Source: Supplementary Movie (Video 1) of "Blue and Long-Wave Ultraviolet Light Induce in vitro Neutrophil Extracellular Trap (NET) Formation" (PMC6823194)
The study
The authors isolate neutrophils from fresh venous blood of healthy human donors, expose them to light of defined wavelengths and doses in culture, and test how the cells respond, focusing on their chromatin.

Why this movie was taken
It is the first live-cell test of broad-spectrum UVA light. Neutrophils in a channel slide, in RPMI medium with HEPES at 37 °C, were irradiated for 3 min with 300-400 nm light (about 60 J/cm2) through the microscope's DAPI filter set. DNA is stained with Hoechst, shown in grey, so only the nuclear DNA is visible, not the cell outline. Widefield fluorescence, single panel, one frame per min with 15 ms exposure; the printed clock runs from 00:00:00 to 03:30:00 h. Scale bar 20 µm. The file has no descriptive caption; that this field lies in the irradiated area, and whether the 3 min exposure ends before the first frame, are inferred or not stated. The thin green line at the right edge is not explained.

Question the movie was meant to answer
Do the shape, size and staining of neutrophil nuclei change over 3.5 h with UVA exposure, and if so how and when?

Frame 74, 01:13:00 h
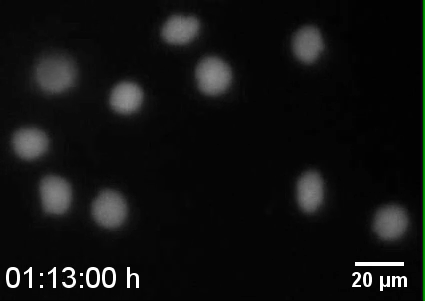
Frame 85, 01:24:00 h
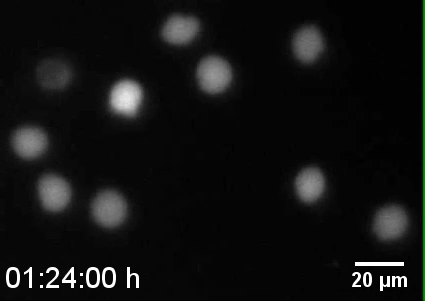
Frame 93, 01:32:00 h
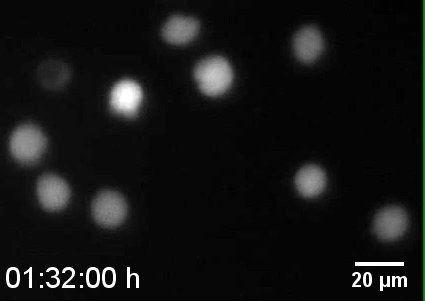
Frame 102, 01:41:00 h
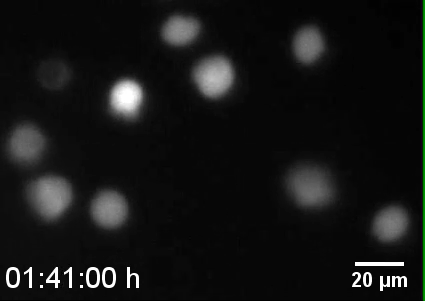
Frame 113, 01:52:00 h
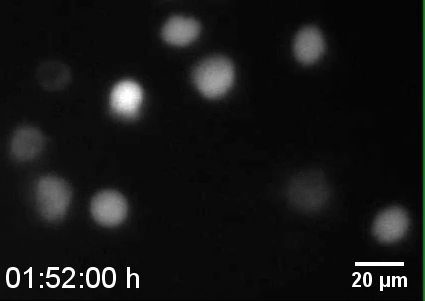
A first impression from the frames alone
Two different modes of losing confinement. Frames and notes: the central, left, rod-shaped and outer lower-left nuclei open by expanding within about a minute, then gain Hoechst signal, then fade. The inner lower-left, upper-right and uppermost nuclei instead drop steeply without lasting expansion while a wide haze spreads; the lower-right one shrinks over several minutes. The first cell to burst looks intermediate, widening with loss and haze. Expansion dominates early and collapse dominates late. Inference: the first mode may be nuclear envelope or cortex failure inside a cell that is still partly closed, the second plasma membrane rupture after the chromatin has already been cut or solubilised during longer confinement.

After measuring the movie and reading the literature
Dying neutrophils open with stain gain or loss
In one film of ten neutrophils after UVA exposure, every nucleus opened suddenly, and in five the DNA stain then rose by about 20-60% before fading while in the other five it fell, mostly in the later cells, but the film cannot show whether these are two separate modes or what broke.

What cannot be decided comes first. Whether an envelope or a plasma membrane broke, whether outside dye entered, and whether DNA was cut all need markers this Hoechst-only movie lacks. There is no second movie. And the claim of two distinct modes failed the test that could be run: the gap between cells gaining and cells losing stain is no wider than one continuous distribution would give (p 0.085-0.37, n = 10).

What is seen is clear. Ten of ten nuclei swell, sit as smooth discs and then open abruptly. Four to six minutes later, 5 of 10 hold 1.21-1.63 times their previous integrated stain and 5 of 10 hold 0.16-0.71 times; frame noise is about 1%. Signs hold for radii of 18-30 px, and unopened neighbours read 0.97-1.11 at the early events. The five gainers open consecutively, frames 79-97; four losers open at 116-166.

The reader's description needs correction. Lasting widening marks only 3 of 5 gainers; the central nucleus gains most and barely widens, while the first cell to open widens and loses. Haze is not confined to losers: it exceeds quiet frames in 9 of 10 cells, 4 of 5 gainers included, though it is stronger in the losers. Early/late holds as a rank trend (rho -0.77, p 0.009), but the first cell to open, after only 45 min swollen, loses stain, the first seven show no significant trend, and group tests range from p 0.03 to 0.15.

The likeliest cause, at about even odds, is loss of plasma membrane integrity with graded outcome: chromatin that stays takes up outside Hoechst, chromatin that is mobile escapes. It rests on the haze in nine cells and on PMA NETosis, where lamin breaks at swelling onset and the cell membrane at release. The central cell, with no haze, does not support rupture and would fit permeabilisation, the reader's closed-cell idea, or a change in bound dye. DNA nicking is needed for UVC NETosis, but cutting as the cause of late loss is untested here.

The paper says only that cloud-like structures form and that SYTOX marks rupture. Figure 1 shows endpoints, and the supplement text has no traces (its pictures could not be shown). The nearest paper opened describes 'shoot' and 'cloud' ejection in fixed cells, blamed on membrane degradation and pressure. Left as new is the live gain or loss in ten UVA-exposed cells: a new case of a known kind. Fast imaging with SYTOX, a membrane dye and a lamin reporter in hundreds of cells would decide.

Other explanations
1. Reader: envelope/cortex failure in a still partly closed cell, then membrane rupture after DNA cutting in the late cells (about 0.15). For: late cells lose; central and mid-upper release little or nothing, which does fit a still closed cell. Against: left, rod and outer lower-left throw haze to 52-65 px while gaining; lamin breaks earlier in related work; upper-left loses after 45 min.
2. Time held swollen sets the outcome by solubilising DNA, with a single membrane event (about 0.15). For: rho -0.77; dwell exact p 0.03. Against: upper-left; no significant trend among the first seven. DNA size not measured.
3. Gain is a fluorescence change of dye already bound, not entry (about 0.2, for the gain only; it can hold beside 1 or 2). Not excluded.
4. Late cells lack a gain because the dye is used up. Medium dye not measured. Late cells stand at 1.5-1.7 times start against 1.8-2.7 reached by gainers, so saturation of binding is unlikely; depletion is open.
5. Lamp, focus or display step below 0.05 for early gains; for late losses the control is thin, but the lost light appears as haze around each cell.

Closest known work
Nearest: PMC10418979 (passages opened). Fixed human neutrophils after A23187 or PMA show two types of chromatin ejection, 'shoot' and 'cloud' (cloud about 10-20%), ascribed to membrane degradation, swelling rate and pressure. Same: release differs between cells and is tied to how the membrane fails. Left as new: live stain gain in 5 and loss in 5 of 10 cells at opening, after UVA, with a rank trend in time. Gain/loss has not been shown to match shoot/cloud.
PMC6138659 (passages opened): live three-phase NETosis; lamin breaks at swelling onset, membrane at release. No gain/loss split in the passages read.
PMC13012954 (passages opened): permeabilisation is seen as dye signal before DNA release.
PMC10282603 (passages opened): UVC NETosis needs DNA-nicking repair steps; no release modes.
PMC7132277 not available; its reply PMC7502743 opened, on actin order only.
PMC10051944, PMC5423591, PMC8458647 (passages opened): no such split found.
PMC10486724 (AFM stages of NETosis) seen only in search, not opened.

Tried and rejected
Two discrete classes: the gap test does not support them. Area as the divider: central and mid-upper gain with almost no widening, upper-left widens and loses. Haze as unique to losers: present in 4 of 5 gainers. Membrane failure shown in all ten: narrowed, central has no haze. Dwell as a clean predictor: upper-left breaks it. A wide-annulus haze sum was unreliable, exceeding the total light lost, and was replaced by near rings with null frames. Lamp or display step for the early gains: unopened neighbours 0.97-1.11. Whole-frame saturation in a check was clock and scale-bar text, corrected in a check.

